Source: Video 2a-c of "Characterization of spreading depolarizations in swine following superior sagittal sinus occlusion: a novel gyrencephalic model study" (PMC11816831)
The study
The authors clip the middle third of the superior sagittal sinus, a large midline vein, in anaesthetised female German Landrace swine. They monitor the exposed cortex for spreading depolarizations (SDs) with electrocorticography and optical imaging.

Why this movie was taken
It belongs to the group recorded with laser speckle contrast and oxygen imaging (MoorO2Flo); only one animal's recording was usable. The right hemisphere is shown with "Clip" labelled. Segments follow one another: 2a, cerebral blood flow (CBF, also labelled Flux); 2b, deoxyhemoglobin; 2c, oxyhemoglobin (OxyHb). Colour gives signal in arbitrary perfusion units, blue (-) to red (+); whether the scale is inverted for deoxyhemoglobin is unclear from the caption. Small squares are four regions of interest, each about 0.8 x 0.8 mm. Their numbering differs between segments: 1 is nearest the clip in the CBF opening, 4 in the OxyHb segment. Title cards and fades are editing. Images were sampled every 5 s; no clock or scale bar is visible in the frames supplied, and playback speed is not stated.

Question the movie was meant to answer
Do blood flow and hemoglobin oxygenation change across the cortex after the sinus is clipped, and if so where and in what way?

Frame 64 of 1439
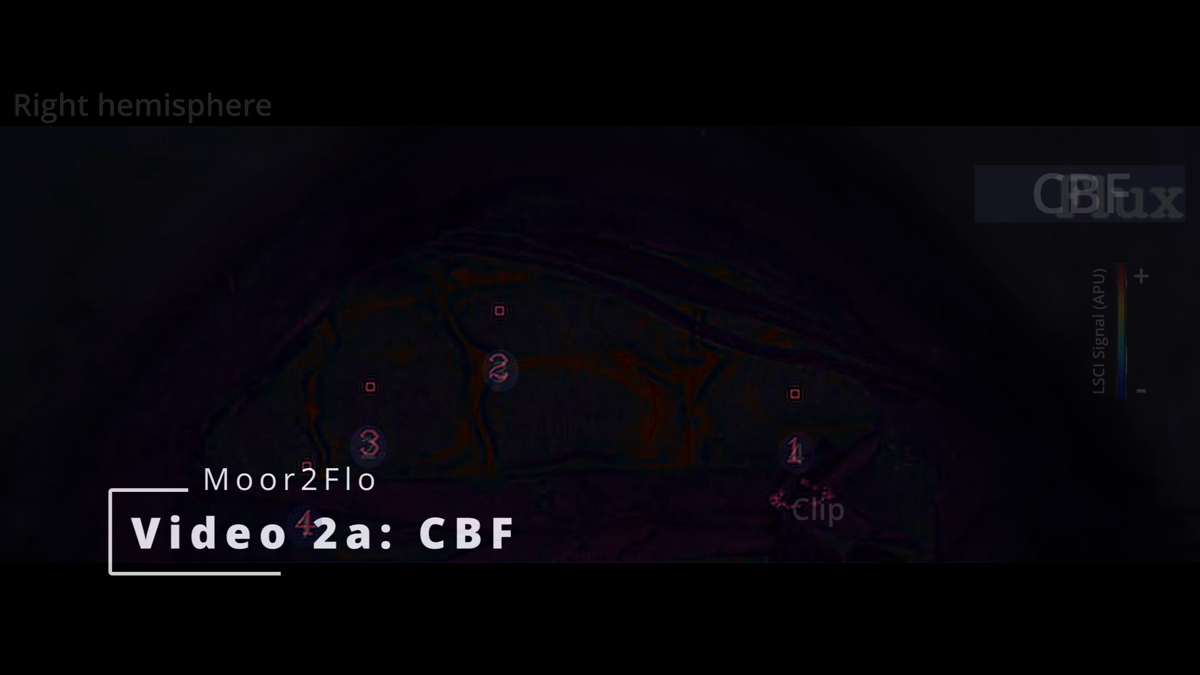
The pig's right cortex is perfused from both sides of its circulation: pial arteries feed it through penetrating arterioles and capillaries, and cortical veins collect the blood and drain into the superior sagittal sinus at the midline. Flow depends on the pressure difference between arteries and veins. Clipping the sinus should therefore raise venous pressure upstream, slow capillary transit and leave more oxygen extracted from each red cell, unless bridging and anastomotic veins reroute the blood. Congested cortex may also become prone to spreading depolarization, a wave in which neurons and glia lose their ion gradients. In other studies it drags flow with it, as hyperaemia where vessels dilate or as ischaemia where they constrict.

Laser speckle reports moving red cells, so this segment tests flow rather than oxygenation. The exposed cortex is perfused: flux is strongest along branching surface vessels, several of which run toward the midline edge, and lower in the parenchyma between them. Two overlapping sets of numbers run in opposite directions; I call the region beside the clip 4 and the farthest one 1. The picture is still fading in, so its dimness is not low perfusion. A clip already lies at the sinus, but one frame cannot show whether it is closed, nor separate arteries from veins.

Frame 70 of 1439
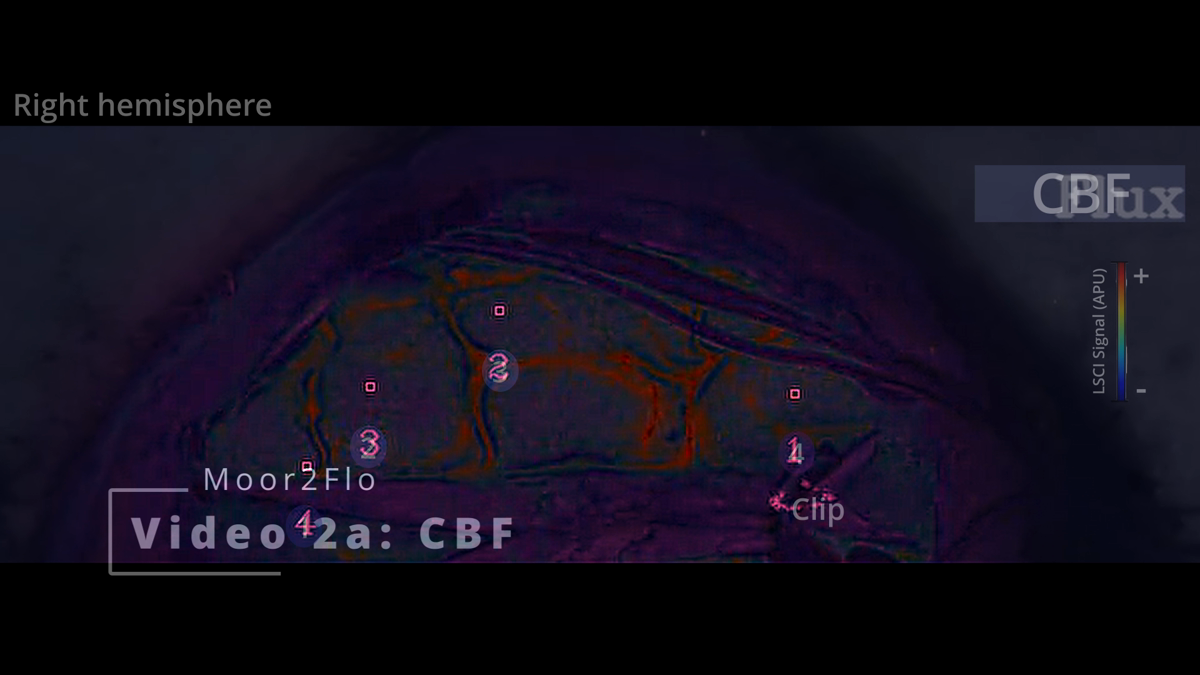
The cortex shows no detectable change in perfusion over this interval. Vessels, parenchyma and surrounding tissue all brighten together with the labels and scale bar, so this is the fade-in continuing, not hyperaemia. Neither a flow response to the clip nor a travelling wave, as a spreading depolarization might produce, can be recognised.

The clearer picture does sharpen the baseline pattern. Red-cell movement remains concentrated along the branching pial vessels between regions 3 and 4 and beside regions 2 and 1, while the parenchyma between them has lower flux, as expected where the signal comes mainly from small vessels. The tissue along the midline also reads low, but dura probably covers the sinus there and speckle imaging samples only superficial flow, so this low signal cannot be taken as proof that the sinus is occluded. Whether drainage is already impaired remains open.

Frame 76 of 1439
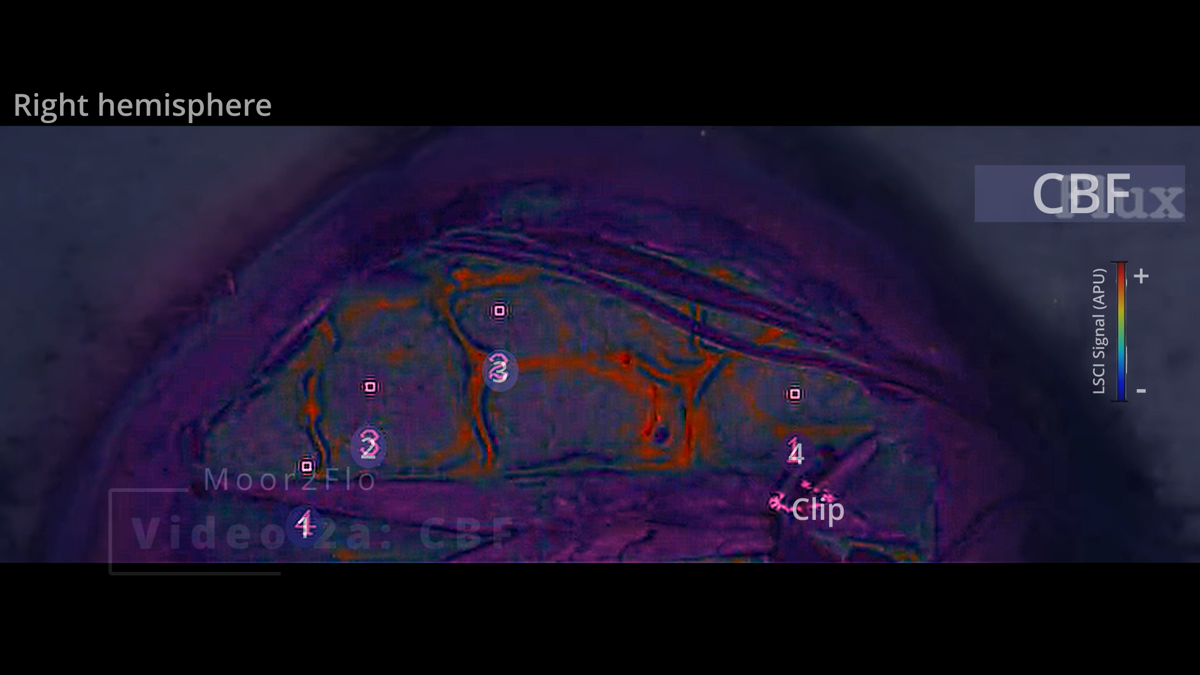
The cortex still shows no clear perfusion response. Flux appears to rise in vessels, parenchyma and the surrounding tissue together, in step with the labels and scale bar, so the fade-in explains it better than vasodilation or recovering flow. A spreading depolarization would probably alter flow as a front crossing the tissue, and no such front passes between the regions. The same pial vessels carry the strongest red-cell movement, including the branching group between the middle of the exposed cortex and the clip, so no large flow-carrying branch has visibly dropped out. That does not exclude raised venous pressure, because surface vessels can keep flowing while drainage reroutes or capillary transit slows.

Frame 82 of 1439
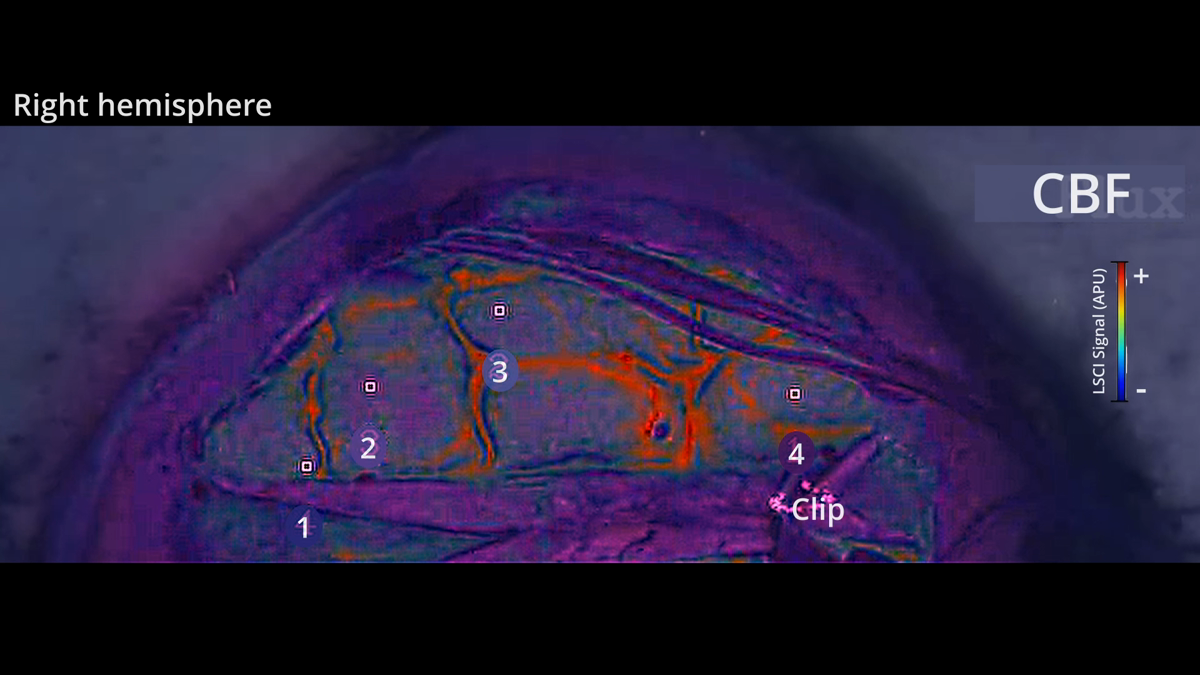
The cortex holds its broad perfusion pattern, with one possible local change. Between the large branching vessel group and region 4, the region nearest the clip, a small oblique streak of higher flux becomes more distinct and stays so. The band running from near region 3 into that group also looks stronger and more continuous. A small rise in red-cell flow would fit, either from ordinary arteriolar fluctuation or, more speculatively, from blood rerouted through a collateral. However, the fade-in is still finishing, so I would not yet call either a response to the clip.

Regions 1 to 3 show no comparable shift, and no front spreads from the streak, so the change does not resemble a spreading depolarization. Narrow low-signal segments run alongside several high-flux bands. They might be slower veins, but vessel edges or image processing could look the same, so they are not evidence of venous stasis.

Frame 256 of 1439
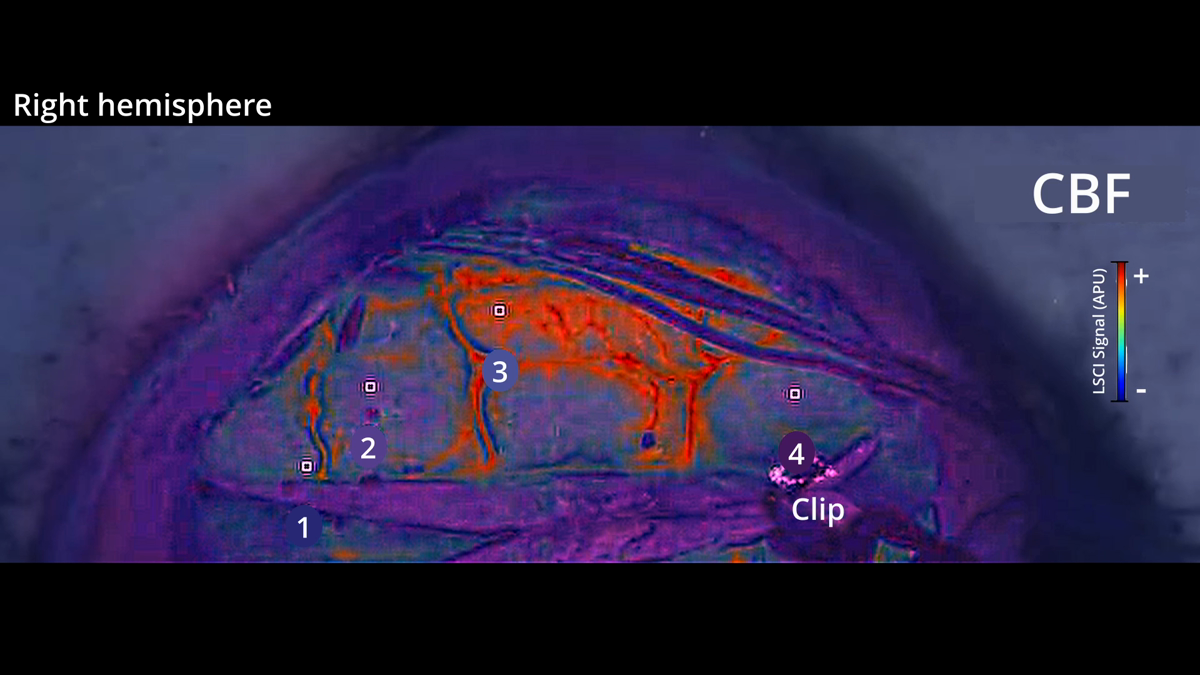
The cortex now produces two patches of hyperaemia, one after the other. Flux first rises in the parenchyma around region 4, beside the clip, starting on the side facing the branching vessels. Early in that rise the clip itself shifts, and for a moment flux jumps in much of the neighbouring cortex at once; speckle imaging reads any movement as flow, so that jump is motion rather than perfusion. Region 4's rise had already begun before the clip moved, so the shift did not start it. The hyperaemia then extends to the lateral edge and returns close to baseline. After a gap, flow rises lateral to the branching vessel group and advances away from the clip until it surrounds region 3. Regions 1 and 2 and the medial parenchyma beyond the connecting vessel otherwise stay unchanged, so a global rise in arterial pressure is unlikely.

An advancing, transient flow increase fits the hyperaemic response to a spreading depolarization: probably, ion disturbance and released vasoactive signals dilate arterioles as the wave passes. Venous congestion may have primed the tissue, but flow alone cannot show depolarization. The second patch could be the same wave re-emerging after crossing hidden sulcal cortex, or a separate event. Its edges follow large vessels, which may mark sulci. No preceding ischaemia is evident.

The streak I treated cautiously near region 4 now looks like the first patch's onset.

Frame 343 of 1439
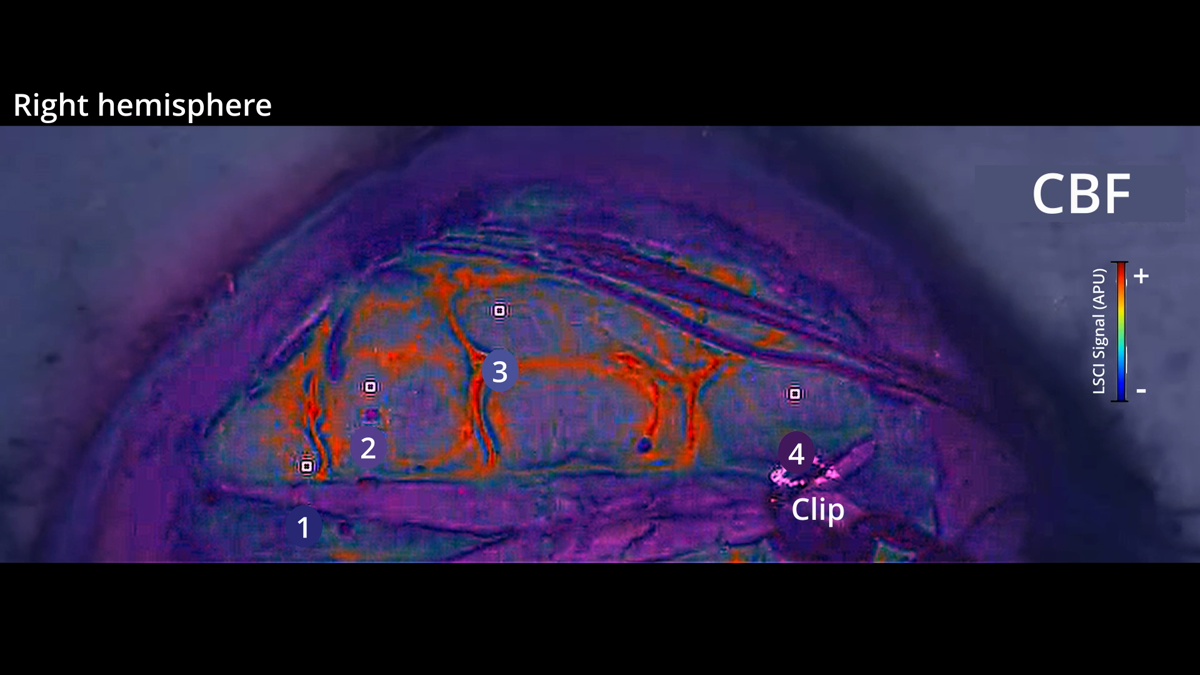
The hyperaemia moves on to the next territory farther from the clip. Around region 3, parenchymal flow falls back close to baseline while the large pial vessels keep flowing. Flux then rises across the vessel that borders region 3, in the cortex lateral to region 2, peaks there with its medial edge near region 2, and subsides as a weaker rise gathers around the vessel between regions 2 and 1 and begins to enter region 1's near edge.

Three successive territories responding in the same direction, with a fourth beginning, make one travelling spreading depolarization more likely than unrelated local events, though matching electrocorticography would be needed to show it. Probably, arterioles dilate as the wave arrives and regain tone after it passes. Hidden sulcal cortex could explain the pauses between patches.

The medial parenchyma beside region 3's vessel again stays near baseline, so the wave or its vascular response seems confined to a lateral strip. No ischaemia precedes the rise, so this looks like normal-type coupling with preserved vascular reserve. Region 3 shows no clear drop below baseline afterwards. Region 4 ends a little lower than when first seen, but it may already have been rising then, so a mild flow deficit there is only possible.

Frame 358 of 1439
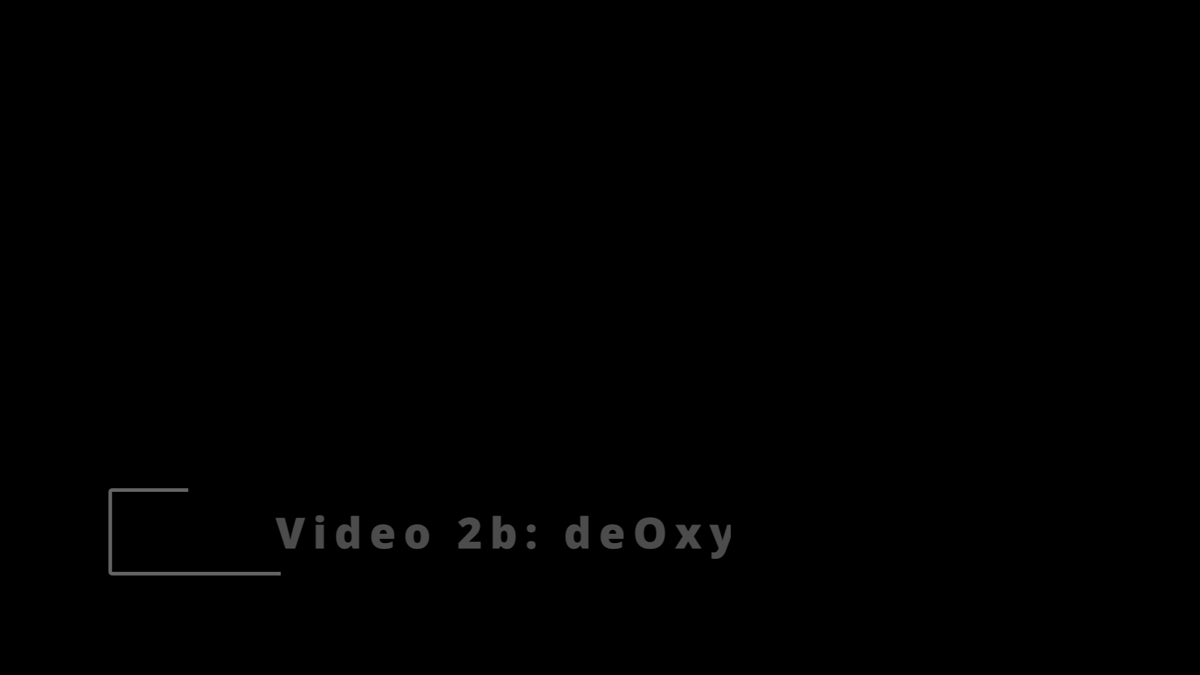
The cortex is out of view here: the flow segment has ended and a title card introduces deoxyhemoglobin, so the blackout is an edit, not loss of perfusion. The flow record stops while perfusion is still raised around the vessel between regions 2 and 1 and climbing at region 1's near edge, so the wave's vascular response had begun to enter that last territory, but its size and recovery there are not shown.

The next signal can test what flow could not: whether oxygen delivery outpaces use. If the dilating arterioles deliver more oxygen than the tissue consumes, deoxyhemoglobin should fall as it is washed out. If the ion pumps' demand outruns supply, or congested venules retain blood, it should rise. A travelling change would favour spreading depolarization, whereas a sustained rise near the clip would point to impaired drainage. The possibly inverted scale must be settled before reading either direction.

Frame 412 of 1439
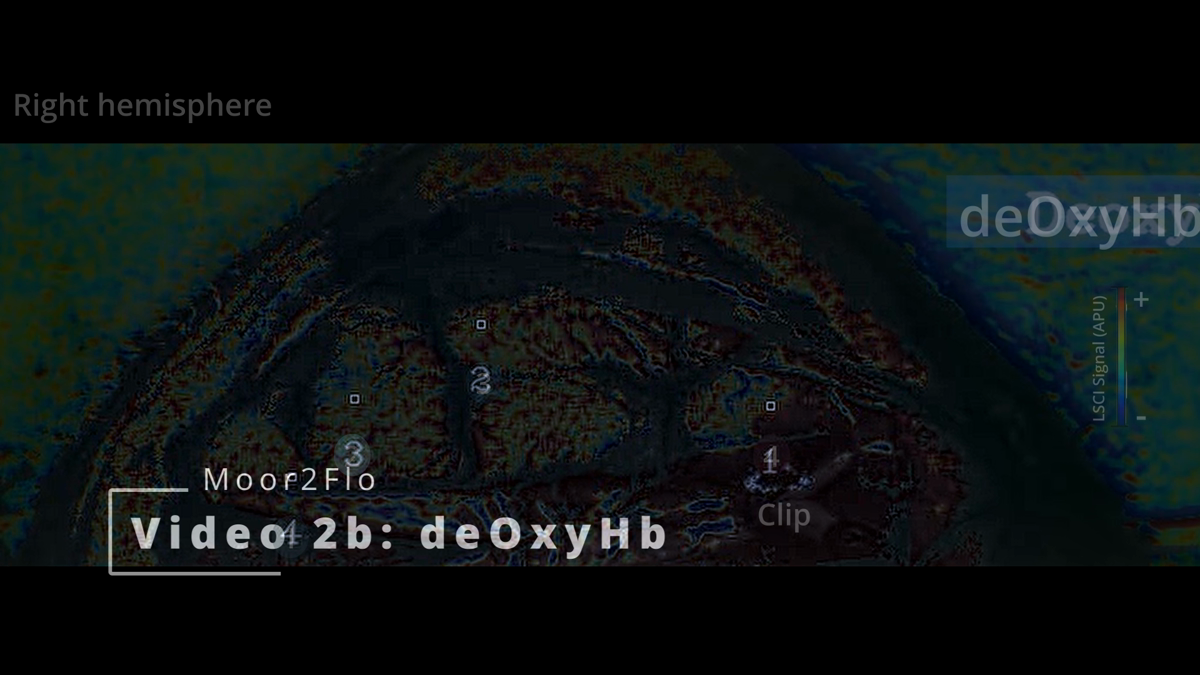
The cortex returns to view as a deoxyhemoglobin map, but it has only just begun to fade in, so no oxygenation change can be read yet. Deoxyhemoglobin reflects the balance between oxygen delivery and extraction, and also how much blood a region holds, so venous pooling and greater oxygen use could raise it alike.

The parenchyma between the pial vessels gives a mottled signal around the regions, while the large vessels stand out mainly as dark bands. Veins should be rich in deoxyhemoglobin, so this could reflect an inverted scale. Dense blood absorbing too much light for a valid estimate is equally plausible, so the vessels do not settle the scale's direction. Nor does the darker, reddish tissue beside the clip establish congestion.

Two sets of numbers overlap again; I keep 4 nearest the clip and 1 farthest. If this segment replays the same recording, which is likely but unstated, the test is whether a change follows the hyperaemia's path.

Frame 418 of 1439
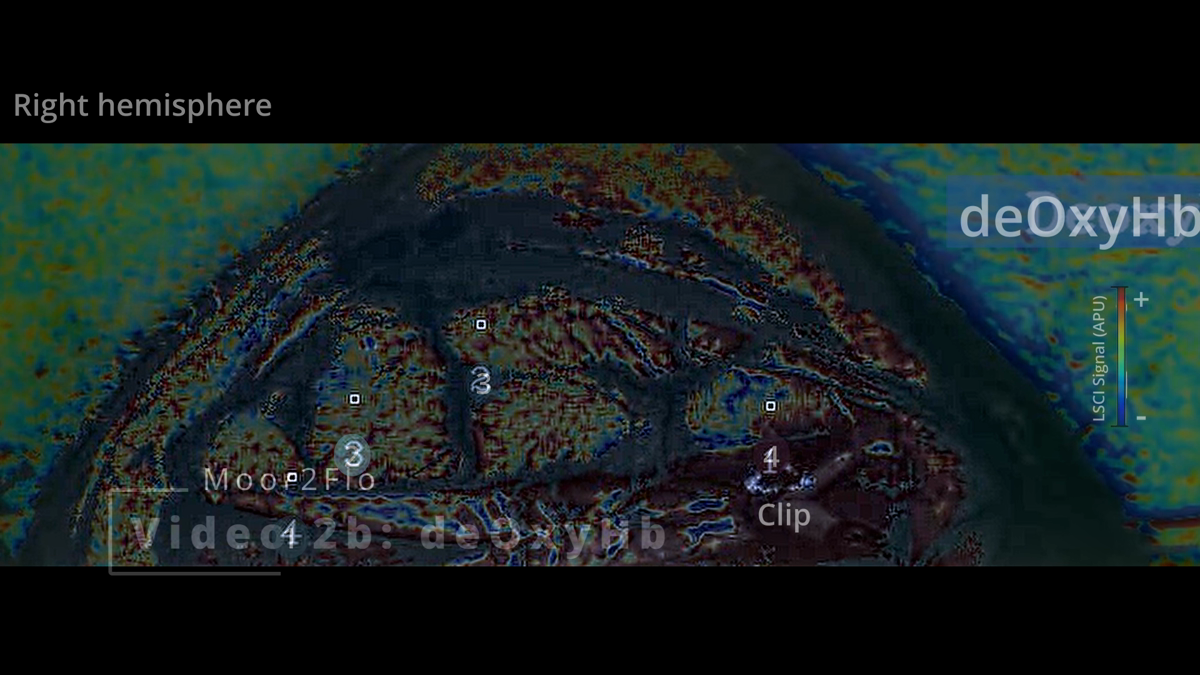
The cortex beside the clip is already changing its oxygenation. Around region 4 the low-scale deoxyhemoglobin patch deepens and widens image by image, first on the side facing region 3, while the measurement site and the far side still read high. The fade-in strengthens everything in step with the labels, but it cannot explain this local drop, because the mottled parenchyma around regions 1 to 3 and in the medial gyrus keeps its level.

The patch lies where the hyperaemia first appeared. If this segment replays the same recording and the scale is not inverted, dilated arterioles are probably washing deoxyhemoglobin out of that tissue; an inverted scale would instead mean greater extraction or pooled venous blood. The fall is already under way as the picture becomes readable, so the true baseline of the side facing region 3 is not well shown. A small low-scale spot near region 2 also stands out, but nothing around it changes, so it is not a response.

No front travels between the regions yet.

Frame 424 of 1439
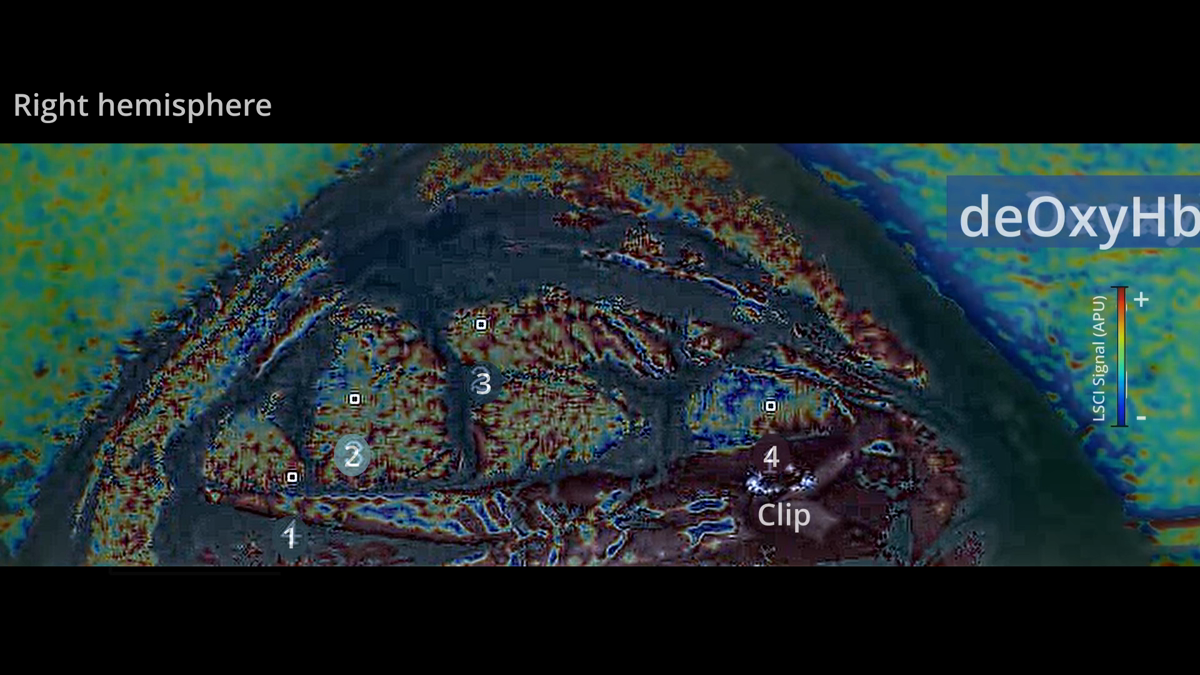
The cortex around region 4 continues its oxygenation change, now as a spreading front. The low deoxyhemoglobin signal becomes continuous on the side facing region 3, reaches the measurement site and starts to enter the far side, which had still read high. Parenchyma around regions 1 to 3 stays mottled at its earlier level, so this remains a local event.

The hyperaemia in the flow segment also began on the side facing the branching vessels before reaching the lateral edge, so the two signals seem to follow one process crossing this gyrus. If the scale is not inverted, dilated arterioles are probably delivering oxygen faster than the tissue uses it. An inverted scale would instead mean greater extraction or pooled venous blood. A matching change travelling through regions 3 and 2 would favour spreading depolarization; so far it is confined to region 4's territory.

The small spot near region 2 has disappeared, so it was probably flicker.

